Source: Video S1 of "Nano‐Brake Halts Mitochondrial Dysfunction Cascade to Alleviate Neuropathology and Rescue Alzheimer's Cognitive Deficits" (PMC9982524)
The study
The authors build a lipid nanoparticle, "nano-brake" (about 25 nm), carrying magnesium and siRNA against cyclophilin D, a regulator of a mitochondrial pore. Its surface peptide is designed to be cut by the enzyme MMP9, exposing a cell-penetrating sequence. They test it in cultured cells and in 5xFAD mice, a model of Alzheimer's disease with amyloid plaques.

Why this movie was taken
It follows the particles in the brain of a 6-month-old 5xFAD mouse after tail-vein injection (41.3 µg/kg siRNA), by two-photon microscopy. Red is DiI, the dye labelling the nano-brake; the text available mentions no separate vessel dye. The elongated red structures are cerebral vessels. The white box marks a region shown enlarged in the inset at top right, where the authors placed a white arrowhead. The printed clock (h:m:s) runs from 00:40:00 to 01:09:56, roughly 5 s per frame (calculated from the frame count). Scale bar 40 µm. Only this one condition is shown.

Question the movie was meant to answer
Where is the labelled nano-brake relative to the cerebral vessels, and does its distribution change during the recording?

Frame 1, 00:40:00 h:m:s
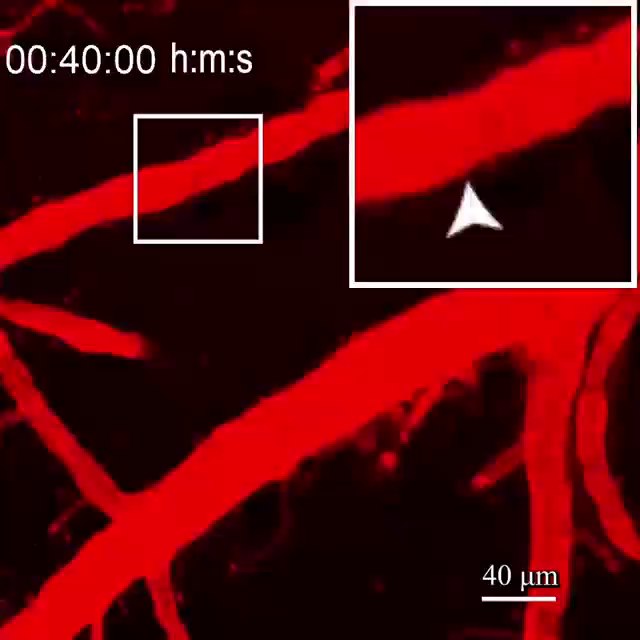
The brain's blood vessels carry the DiI-labelled nano-brake through the field, behind the blood-brain barrier. Endothelial cells joined by tight junctions, with pericytes and astrocyte endfeet around them, normally keep particles of about 25 nm from slipping between cells, so entry would probably require vesicular transport across the endothelium or a weakened barrier. In Alzheimer's models, amyloid can injure vessel walls and MMP9 is often raised. MMP9 could expose the particle's cell-penetrating peptide, though neither enzyme activity nor plaques are labelled here. The experiment asks whether the label stays in the blood or reaches the tissue.

At 40 minutes, much of the label is still in the vessels: DiI fills a trunk roughly 40 µm wide, its branches and narrower neighbours, so circulating particles, or dye they have shed to lipoproteins or blood cells, have not been cleared. The trunk's signal looks saturated, so modest changes in blood concentration would be hidden. Most tissue between vessels is dark, including beside the wall at the arrowhead, so there is no broad leakage. Faint spots and short threads lie near some walls; these may be capillaries crossing the focal plane, or label held in or just outside the wall. The blunt-ended vessel probably leaves the focal plane.

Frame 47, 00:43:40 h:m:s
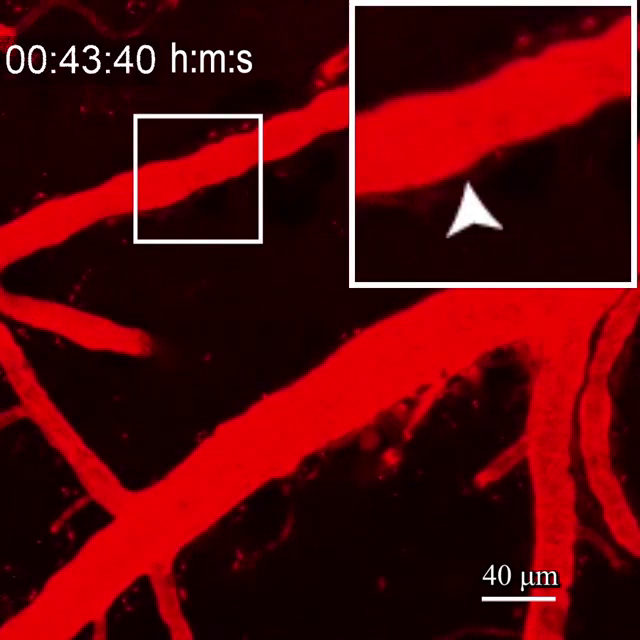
The vessels still hold most of the DiI label, and the barrier shows no broad leak: over nearly four minutes the trunk and branches stay filled while the tissue between them stays dark. Discrete spots beside several walls are now easier to see, but most were resolvable within the first half minute, when the picture itself sharpened, so I would not count them as newly arrived particles. Many keep their positions, which fits label held in endothelial vesicles, pericytes or perivascular macrophages better than particles spreading freely, although small capillary cross-sections remain possible.

At the arrowhead, the vessel edge now carries a tiny protrusion with very faint signal beside it. This could be early accumulation at the wall, but a slight tissue or focus shift could also produce it.

The curved thread below the trunk is a capillary: in the last half minute its continuous signal breaks into bright pieces separated by dark gaps, as expected when unlabelled blood cells enter a narrow tube of labelled plasma. Fine dark mottling in the narrower branches probably has the same cause, favouring a largely plasma-borne signal.

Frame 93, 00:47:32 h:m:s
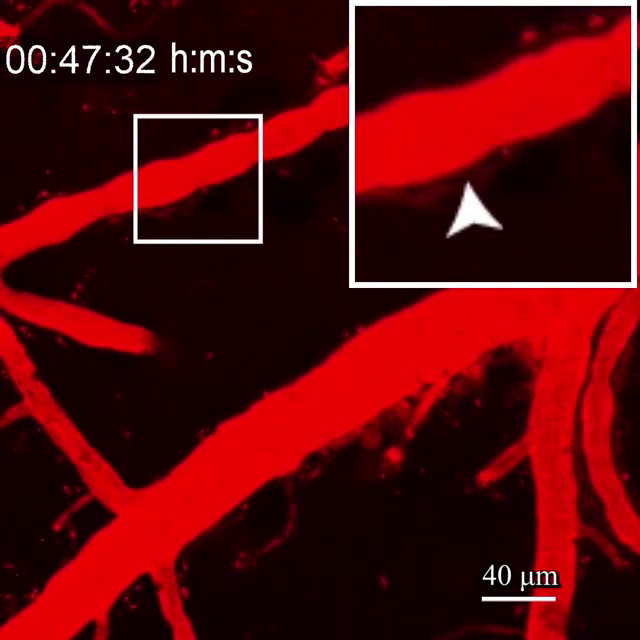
The vessels still retain the DiI label, with no measurable spread into the tissue. Beside the arrowhead, the tiny protrusion now looks like a spot just off the vessel edge, with a slightly clearer faint band along the same wall. The spot has moved with the vessel and its neighbouring spots, so it is probably anchored at the wall; the apparent separation does not show a particle leaving. The band could be label collecting in the wall or perivascular space, but a small focal shift could also reveal it.

The curved capillary below the trunk carries blood cells during these four minutes. Its labelled plasma fills the whole loop at times, then splits into bright pieces whose dark gaps change place from one moment to the next, as when cells travel in single file through plasma. That pattern favours a perfused capillary over leaked label. Most other wall-side spots persist, consistent with retention by vessel-associated cells. In the narrow branch feeding or leaving the trunk, dark patches and streaks rearrange, as expected if blood cells are still flowing there too.

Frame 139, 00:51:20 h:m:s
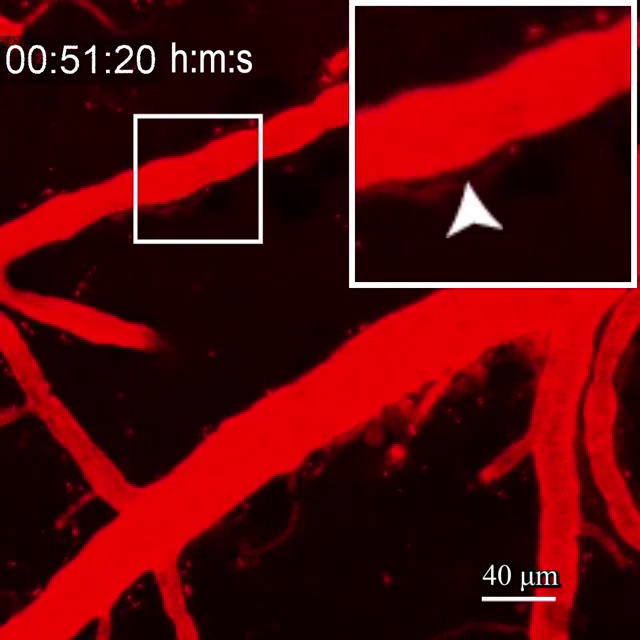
The DiI label remains mainly in the blood, and the barrier still shows no broad leak. Beside the arrowhead, the spot and faint band now stand slightly clearer of the vessel edge, with a thin dark gap between. The spot moves mostly with its vessel and neighbouring spots; the extra separation, about half a micrometre, is too small to establish exit from the wall. Label held by a perivascular cell or in the space around the vessel would fit, as would a small focal shift.

The curved capillary below the trunk keeps changing its pattern of labelled plasma and dark, cell-sized gaps for most of the interval, so blood cells were still moving through it. For about the last half minute a single gap, about 5 µm long, has stayed just below its junction with the trunk; a cell may have paused there.

The vertical branch and its neighbour keep the same plasma signal, so they give no sign of clearance. Their edges are slightly brighter than their axis, which blood cells travelling along the centre with a cell-poor plasma layer at the wall could produce; label binding to endothelium is an alternative.

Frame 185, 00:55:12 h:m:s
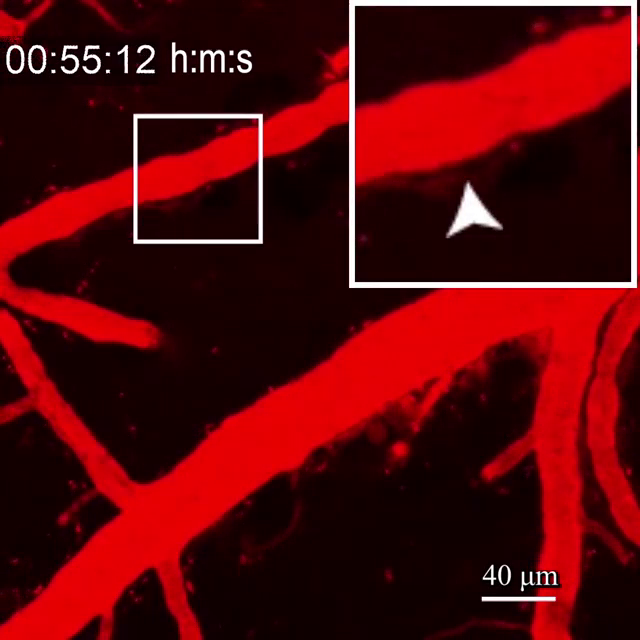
The vessels keep the DiI label in the blood, and over these four minutes the barrier neither opens nor passes more label that I can detect. At the arrowhead, the wall-side spot stays about as far from the lumen as before, while the faint band beside it becomes dimmer and more diffuse. Label building up outside the vessel should have strengthened that band, so its fading favours a changing focal plane, although local redistribution remains possible.

The curved capillary below the trunk has probably stalled. The dark gap just below its junction keeps its place throughout, whereas earlier gaps rearranged within seconds. A blood cell lodged there would exclude labelled plasma in this way; a dark patch that does not move is how stalled capillaries are recognised in other Alzheimer's-model mice (PMC7455035), though the cell type is not marked here. The fine side vessel at the narrow branch's junction with the trunk ends the interval beaded with labelled plasma and darker stretches, so cells are still passing there.

The whole vascular bed shifts together by about 1.5 µm, carrying the wall-side spots and the short row of spots near the blunt-ended vessel. Keeping their arrangement fits label held in cells or fixed to structures rather than freely diffusing particles.

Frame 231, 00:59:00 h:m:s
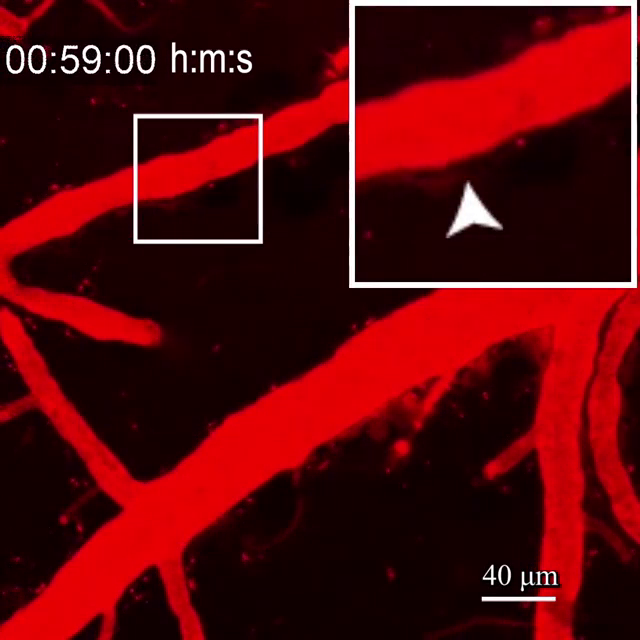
The vessels continue to retain the DiI label, and the tissue between them shows no clear rising haze over these four minutes, so the barrier still is not leaking broadly. At the arrowhead, the wall-side spot remains distinct just outside the lumen. It shifts by a micrometre or two along with another spot deeper in the tissue, so it is probably held by a perivascular cell or by the wall, not migrating away. The faint band beside it fades a little further, which again argues against steady build-up outside this vessel.

The row of spots near the blunt-ended vessel changes: its outermost members dim while those nearest the wall begin to curve round a dark centre. Vesicle movement within a cell could rearrange them, but different parts of one structure entering focus is simpler.

The curved capillary below the trunk still shows the same dark gap near its junction, now for about eight minutes, so its probable stall continues. The fine side vessel by the narrow branch lost its beaded plasma signal early in the interval and its shaft stays dim, although neighbouring spots do not fade; blood cells occupying its lumen would explain that better than focus. Shifting dark patches in the narrow branch are probably blood cells still flowing.

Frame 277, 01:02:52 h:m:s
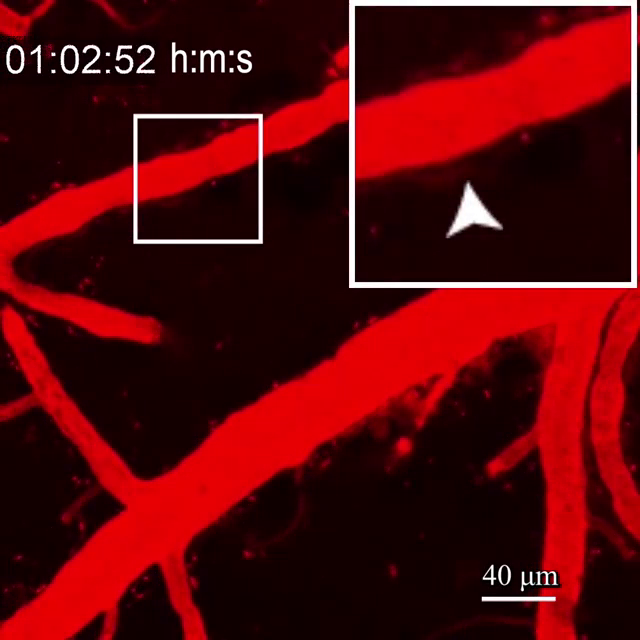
The boxed vessel gains a new feature outside its wall. On the side opposite the arrowhead, where nothing had been visible, faint spots and a thin layer appear from about 01:01 and strengthen to the end of the interval. Label reaching the perivascular space or cells could do this, but the trunk's wall and the arrowhead side do not gain signal in step, and the field is drifting steadily, so a sheath moving into focus is at least as likely. At the arrowhead, the spot keeps its gap and shifts with the tissue, while the faint band stays weak.

The fine side vessel by the narrow branch brightens abruptly near 01:00, stays filled for over two and a half minutes, then dims abruptly just before the interval ends. The spots a few micrometres away hardly change, so labelled plasma giving way to crowded blood cells fits better than focus. The curved capillary below the trunk keeps its fixed dark gap, and its probable stall now exceeds ten minutes.

Beside the blunt-ended vessel, the spots partly ring a dark centre. Vesicles around an unlabelled nucleus, perhaps in a perivascular macrophage, could look like this, but no cell marker confirms it. Elsewhere the tissue stays dark.

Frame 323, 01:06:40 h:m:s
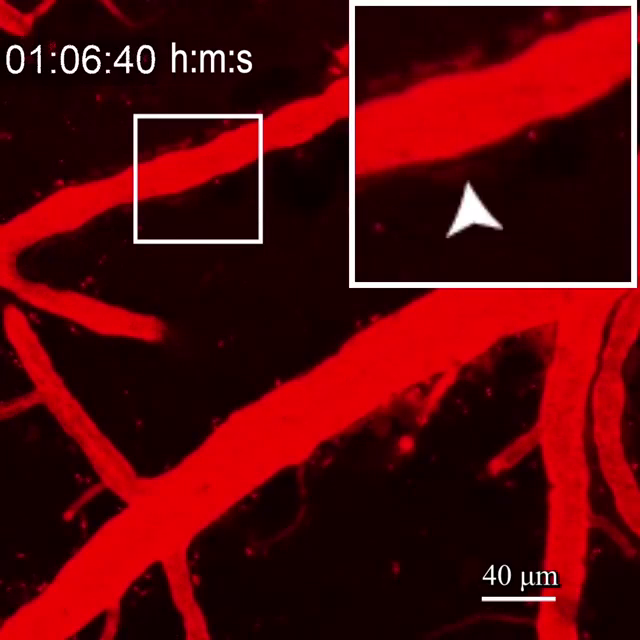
The boxed vessel's outer layer opposite the arrowhead keeps growing: the faint spots join into a streak that brightens and extends along the wall for tens of micrometres, with a thin dark line between it and the lumen. Labelled material moving along the perivascular space would spread like this; in other mice, targeted nanoparticles cross mainly at post-capillary venules and then move along that space (PMC8257611). A tilted vessel drifting through focus would also reveal a sheath progressively, and no other wall I measured gains signal, so entry is not established. At the arrowhead, the spot shifts with the deeper tissue spot and keeps its gap, and the band does not build up.

The curved capillary's dark gap, fixed for more than twelve minutes, moves about 8 µm farther from the trunk near 01:03:30. At the same moment labelled plasma refills the fine side vessel. A brief change in flow or pressure reaching both could explain this, though a small jump of the tissue cannot be excluded.

Near the blunt-ended vessel, the bright spots still curve round a dark centre, but its far side is fainter, so a perivascular cell remains only a guess. Dark mottling in the narrow branch now includes lengthwise streaks, probably blood cells.

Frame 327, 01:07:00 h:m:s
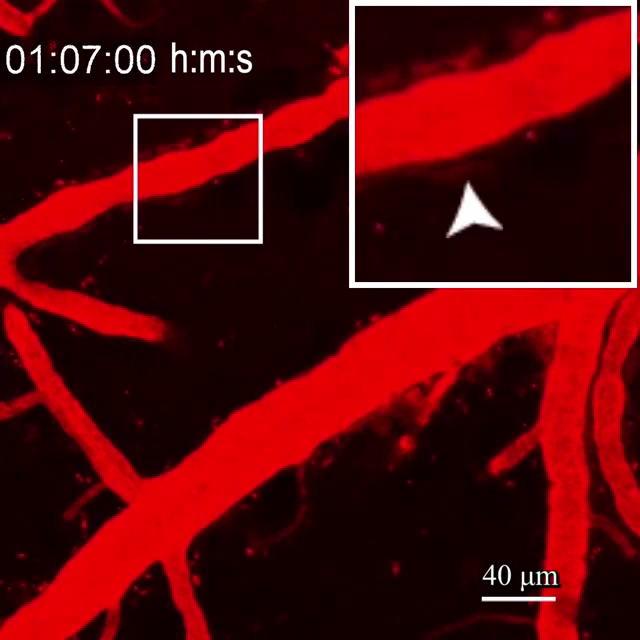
The vessels keep the DiI label and the barrier shows no new leak over these 20 seconds. The clearest change is in the fine side vessel beside the narrow branch's junction with the trunk: its bright, bulb-like tip loses about half its signal in a single step and stays dim, its shaft fades by about a third, and the wall-side spots a few micrometres away persist. The blunt-ended vessel's faint tail keeps its length, so the optical section as a whole has not visibly moved. Blood cells filling this thin vessel and displacing its labelled plasma would explain so local and abrupt a loss. Label escaping into tissue should leave a haze, and none appears.

At the arrowhead, the wall-side spot keeps its place and gap from the lumen, and the faint band does not accumulate. The streak outside the opposite wall of the boxed vessel remains. In the narrow branch, the mottling still changes, consistent with continuing flow.

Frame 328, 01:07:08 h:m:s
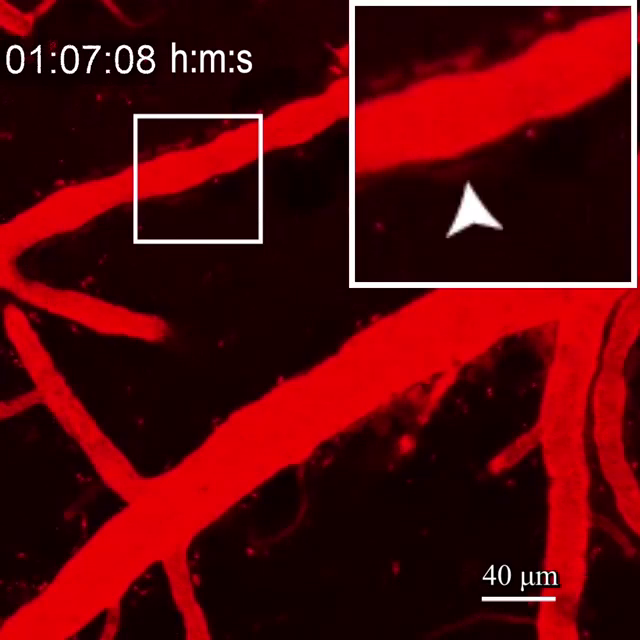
The fine side vessel beside the narrow branch's junction with the trunk loses most of its remaining DiI signal in a single step: after its tip dimmed, its roughly 25 µm shaft is now only a faint trace. The whole tissue nudges slightly at the same moment, but the spots within a few micrometres of the shaft persist, so the loss is far more local than a change of section. Labelled plasma displaced by blood cells crowding this thin vessel now looks the likelier cause; a small local tilt is not excluded. No haze appears around the vessel, so the label has not visibly escaped into the tissue.

The curved capillary below the trunk changes in the same step: its dark gap shifts back toward the junction. Both vessels connect near the same stretch of trunk, so a shared change in flow is possible.

Elsewhere the barrier holds as before. At the arrowhead, the wall-side spot keeps its gap from the lumen. The narrow branch's mottling rearranges again, so blood cells are probably still flowing there.

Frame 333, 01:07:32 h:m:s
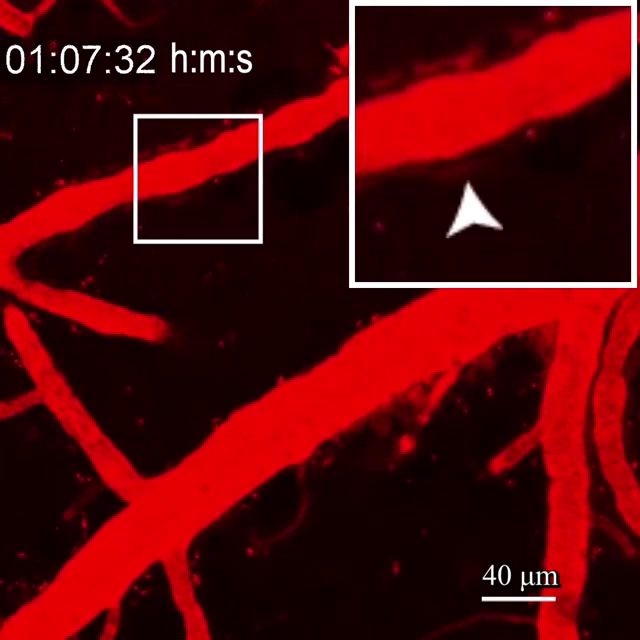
The vessels hold the DiI label as before, and the barrier passes no detectable extra label in these 24 seconds: the tissue stays dark, and the wall-side spot at the arrowhead keeps its gap from the lumen while the faint band beside it does not build up. The streak outside the opposite wall of the boxed vessel also stays as it was.

The fine side vessel beside the narrow branch's junction with the trunk does not refill and remains a faint trace, its tip slightly brighter than its shaft. The picture renews only once or twice in this time, so I cannot tell whether single cells are passing. A packed column of red cells, moving or halted, would leave only a thin film of labelled plasma and look like this. Capillaries stalled by adhering neutrophils are known in other Alzheimer's-model mice (PMC7303150), but a single lodged cell would normally leave bright plasma on either side, and none is seen. A local tilt remains possible but is hard to reconcile with unchanged spots beside the vessel.

In the narrow branch, the dark mottling keeps changing, so blood cells are probably still flowing.

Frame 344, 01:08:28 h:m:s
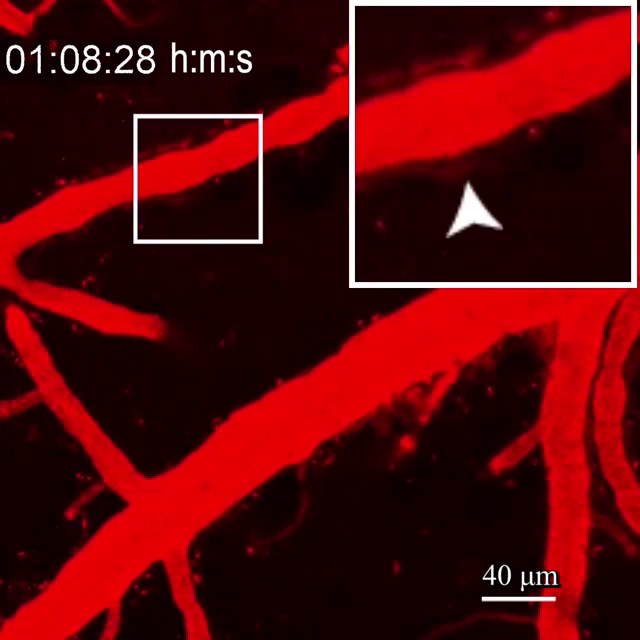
The fine side vessel beside the narrow branch's junction with the trunk regains its DiI signal, so its loss was reversible and it had neither ruptured nor closed for good. For over a minute it stays a faint trace; then, at the end of the interval, shaft and tip brighten together in a single step, and the shaft returns as bright beads separated by darker stretches. Labelled plasma broken up by blood cells looks like this, so a brief halt or a column of crowded cells that cleared explains the loss better than a vessel tilting out of the optical section. The spots beside it barely change, which supports that reading.

The curved capillary below the trunk keeps a dark gap near its junction, so it may still be stalled. The streak outside the boxed vessel's wall opposite the arrowhead persists without growing. At the arrowhead, the spot remains close to the wall and the band is only marginally clearer. The tissue gains no haze, so the barrier shows no new leak. The narrow branch's mottling changes and softens, probably as blood cells keep flowing.

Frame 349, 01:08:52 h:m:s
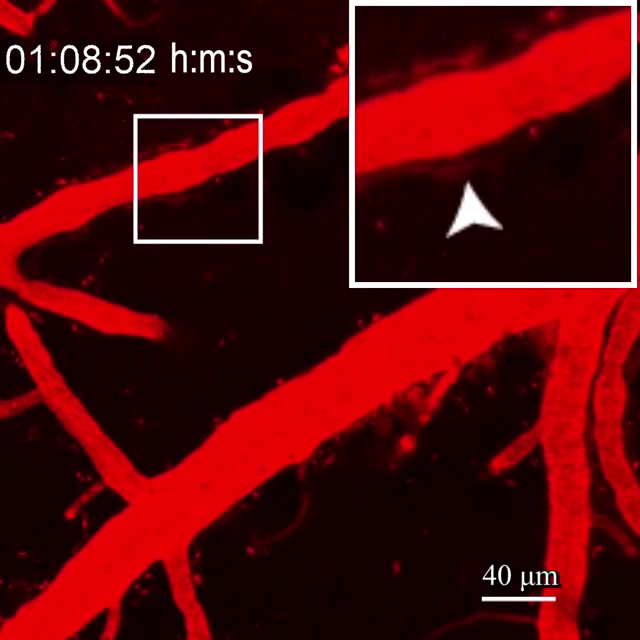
The vessels keep the DiI label in the blood, and the barrier shows no new leak over these 24 seconds: the tissue between vessels stays dark, with no new spots that I can follow. The fine side vessel beside the narrow branch's junction with the trunk stays filled, and its bright beads and dark stretches change position along the shaft, so blood cells are probably passing through it again. The curved capillary below the trunk still shows its dark gap.

At the arrowhead, the wall-side spot keeps its gap from the lumen. The faint band beside it is slightly more distinct from the vessel edge but no broader, so label has not measurably built up there. The streak along the opposite wall also persists, as label held in the wall or perivascular cells would.

Fine dark mottling is crisper in the vertical branch, its neighbour and even the trunk. Blood cells excluding label probably contribute, but its appearance in all of them together suggests a sharper picture rather than falling plasma label.

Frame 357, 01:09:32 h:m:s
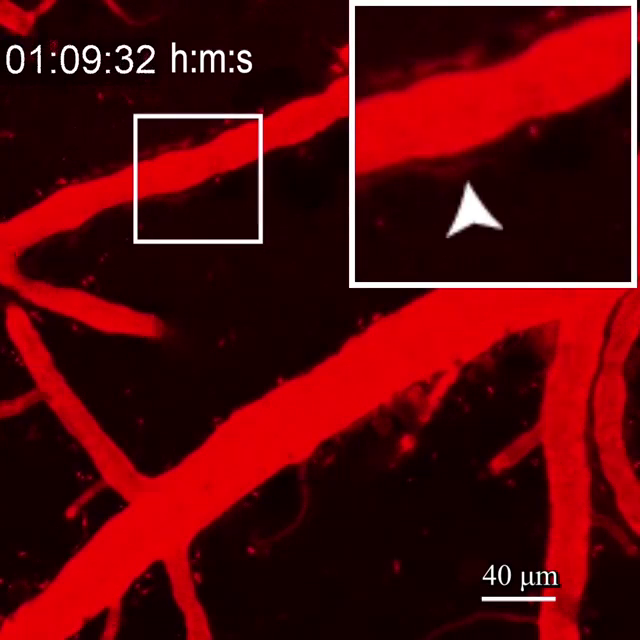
The vessels keep the DiI label in the blood, and the barrier shows no broad leak in these 40 seconds, as the tissue between them stays dark. At the arrowhead, the faint band now stands out as a thin streak just outside the lumen, with a narrow dark gap between. Label held in perivascular cells or the sheath around the vessel would look like this, and such a thin layer could be an early stage of entry. However, the wall-side spot keeps its gap, the deeper tissue spot dims, and the streak on the opposite wall does not brighten in step, so a small focal change is a simpler explanation than new label crossing the wall.

The curved capillary below the trunk changes: the dark gap near its junction begins to fill with labelled plasma, so the cell that probably blocked it may have moved on. The fine side vessel beside the narrow branch remains filled and becomes more even, with fewer dark stretches along its shaft. Mottling softens in the trunk and vertical branch together, which supports my view that its earlier crispness came largely from picture sharpness rather than falling plasma label.

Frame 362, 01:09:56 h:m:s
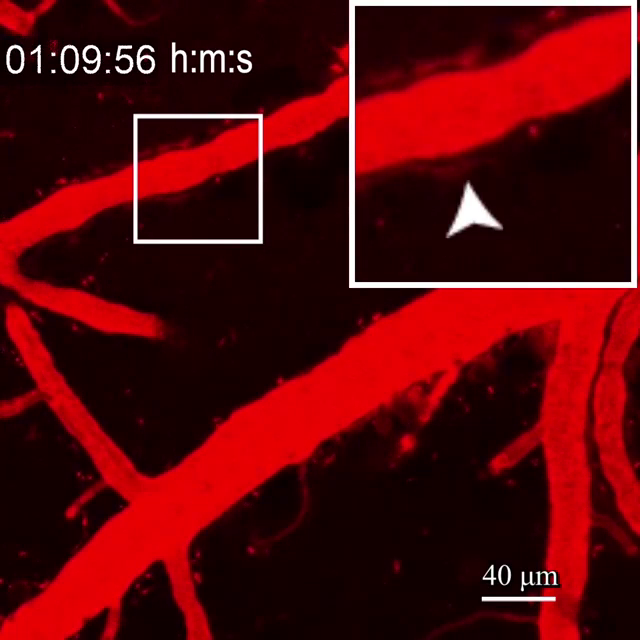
The vessels end the recording still holding most of the DiI label, and the barrier shows no broad leak in these last 24 seconds: the tissue stays dark and the fine side vessel by the trunk remains filled. The curved capillary below the trunk is now bright along its whole loop, so labelled plasma passes the place where a dark gap had long been fixed. At the arrowhead, the streak outside the lumen persists without measurable change, and the wall-side spot keeps its gap. A thin layer held in the wall or perivascular cells still fits best.

Over the half hour, the boxed vessel shows more signal just outside its lumen, most clearly in the streak that appeared opposite the arrowhead, but I cannot follow any of it into the tissue. Slow entry remains possible, because a few 25 nm particles would probably be too dim to see beside saturated vessels. The persistent spots could also include autofluorescent lipofuscin in perivascular macrophages; without a pre-injection image, they cannot all be counted as label.

